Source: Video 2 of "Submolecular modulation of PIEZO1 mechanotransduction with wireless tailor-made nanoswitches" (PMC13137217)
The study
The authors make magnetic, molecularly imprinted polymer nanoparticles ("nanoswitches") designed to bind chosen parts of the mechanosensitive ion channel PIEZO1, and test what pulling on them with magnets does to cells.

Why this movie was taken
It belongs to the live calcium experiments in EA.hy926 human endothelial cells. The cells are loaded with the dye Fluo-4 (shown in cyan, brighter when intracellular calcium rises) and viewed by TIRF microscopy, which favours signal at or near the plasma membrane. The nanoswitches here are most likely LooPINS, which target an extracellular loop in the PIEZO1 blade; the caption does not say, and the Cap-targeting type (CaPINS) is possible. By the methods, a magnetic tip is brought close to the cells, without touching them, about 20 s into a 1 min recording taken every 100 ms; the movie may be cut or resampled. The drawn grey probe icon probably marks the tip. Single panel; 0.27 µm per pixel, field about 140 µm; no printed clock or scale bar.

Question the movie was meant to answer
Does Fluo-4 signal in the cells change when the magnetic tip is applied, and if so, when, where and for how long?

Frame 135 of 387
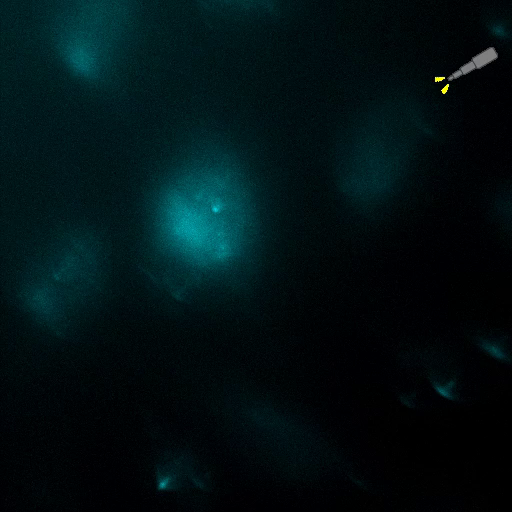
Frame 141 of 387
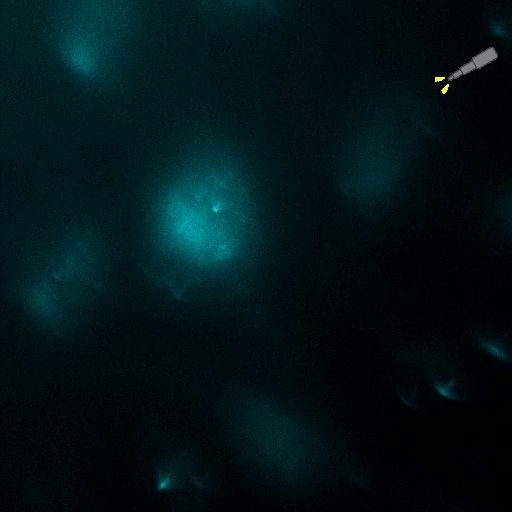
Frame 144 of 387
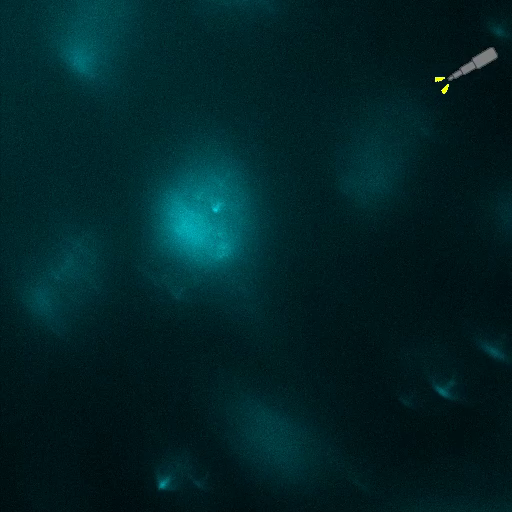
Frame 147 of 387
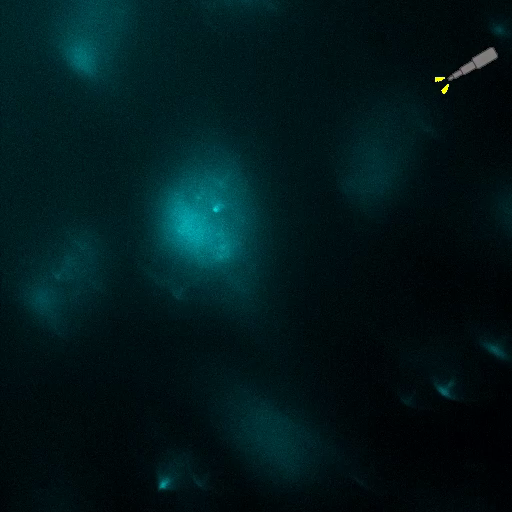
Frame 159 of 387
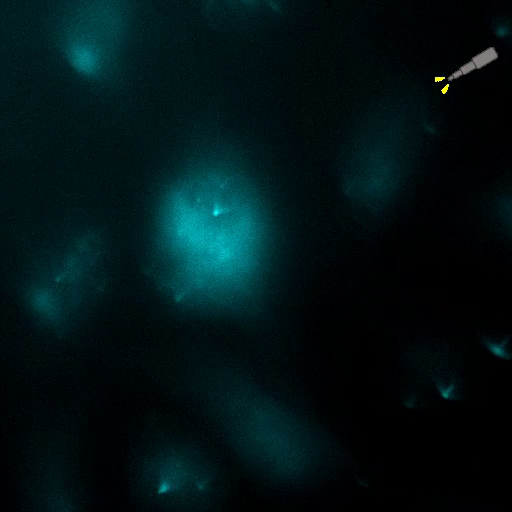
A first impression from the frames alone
Main cell onsets are ordered by distance from the lower-centre cell, with later delays close to diffusive scaling. Seen: approximate onsets are frames 135 (lower-centre), 147 (central), 171 (left), 177 (icon-side) and 254 (upper-left). Rough centre distances from the lower-centre cell, judged by eye, are 55, 66, 78 and 113 µm, so order follows distance from that cell and not from the drawn tip. For the last three cells, delay scales roughly with distance squared. Taking r²/4t gives about 170-230 µm²/s if the movie spans 60 s, or about 800-1100 at 100 ms per picture. Established: small molecules such as ATP diffuse at hundreds of µm²/s in water. Inference: one early cell may release a diffusing signal, so later cells may not report their own PIEZO1 being pulled. The small lower-left cell is an exception, being nearer but rising only around frame 155, and so few cells could fit by chance.

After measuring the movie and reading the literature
Calcium rises cross neighbouring cells in order
In two movies, after the magnet is brought near, calcium rises in the cells one after another across the picture, so some cells counted as 'activated' may be answering a spreading signal rather than the magnet's pull on their own channels, though no blocker test shows this.

No blocker, perfusion or tip-position record exists for this movie, so cause and messenger are untested. What can be seen is order and direction.

The cells do not brighten together. With local background removed, onsets are 135 (lower-centre), 152 (lower-left), 155 (central), 172 (left), 183 (icon-side) and 257 (upper-left). The first reader's five cells do rise in order of distance from the lower-centre cell (p 0.042), and seven regions follow squared distance well (R2 0.94). But with the two weak right-side patches included the ordering fades (9 regions, rho 0.33-0.50, p 0.10-0.18). The right-edge patch rises together with the lower-centre cell 88 um away. One dim edge patch therefore carries much of the case against that cell as source, and I keep it as a rival at about 20%.

A front moving up and left fits all 9 regions (R2 0.84, p 0.002), but only p 0.07 in the 6 whole cells and 0.09 without the upper-left cell. Direction inside cells adds independent support: in 6 of 6 whole cells the rise sweeps along the front's direction, and in 4 of 5 later cells this fits better than a sweep away from the lower-centre cell.

Video 1, the CaPINS movie, shows a sweep from right to left (8 regions, R2 0.95, p 0.001; 6 whole cells, p 0.016). Inside cells, 5 of 6 agree at 30-50% of the rise, 4 of 6 at 70%, and the left cell opposes it. Distance from the first responder fails there (p 0.18). Video 3 has too few cells, and those rise and fall separately.

Diffusion is not measured: coefficients change severalfold with the cells and origin chosen. The clock is inferred as 0.1 s per distinct picture; the LooPINS mean trace has a spike near 2 s, where this movie's flash falls. Speeds are then 34 and 22 um/s, beside about 17 um/s in endothelial chains.

I favour a calcium front relayed between cells (about 50%), with ATP release downstream of PIEZO1 a known endothelial route. A graded direct stimulus from the tip's side is the main rival (about 22%), since first rises coincide with flashes in both movies.

The paper shows mean traces and activation shares but, in what was read, no order. Such waves are well known (PMC3531288); what is new is an ordered sweep in two nanoswitch movies, and a caution about treating cells in these fields as independent.

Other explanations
1. Graded direct stimulus (about 22%): tip force or fluid flow reaches one side first. For: first rises coincide with flashes and defocus in both movies; the Video 1 flash is brightest lower right; the tip is lowered to the glass. Against: upper-left cell rises about 120 frames after the first.
2. Lower-centre cell as the releasing source, the original idea (about 20%). For: squared distance fits 7 regions well (R2 0.94, better than the plane's 0.83). Against: right edge rises at the same time 88 um away, though weakly; lower-left is late; sweep directions favour the front. Its own filling from the lower-right end does not exclude it as source.
3. Independent oscillators in chance order (about 7%). For: Video 3 cells rise and fall separately, some before the icon. Against: plane p 0.002 and 0.001.
4. Focus or light artefact (about 1%): flashes are brief; rises are cell-shaped and outlast them.

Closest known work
Nearest, opened (passages): PMC3531288, mechanically started calcium waves along chains of human endothelial cells, about 17 um/s, gap-junction model. Same: endothelium, mechanical start, similar speed on the inferred clock. Differs: one touched cell, patterned chain, no magnetic pull. Left as new: such an ordered sweep in PIEZO1 nanoswitch recordings.
PMC5640625, opened (passages): astrocyte waves, 22.6 um/s near by gap junctions, 9.3 um/s far by diffusing ATP; touched cell.
PMC13738708, opened (abstract-length text): slowing endothelial wound wave consistent with ATP diffusion, 197 um reach; laser wound.
PMC6853025, opened (passages; review): endothelial PIEZO1 opening releases ATP through pannexins, acting on P2Y2; no magnetic particle wave in passages read.
PMC13037106, not opened: magnetic particles and Piezo1 in Schwann cells.

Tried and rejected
Drawn icon as origin: rho -0.12 for 9 regions in the main movie; in Video 1 it is 0.62, below 0.95 for the best direction. A diffusion coefficient: fitted values run 650-2500 um2/s and the best origin jumps across the field. Second rises as a repeat: no clean order. A check's icon-side direction and a check's early bottom-left onset: corrected in checks. Strong rejection of the lower-centre source, as first drafted: withdrawn, since it rests on one weak edge patch and sweep directions.

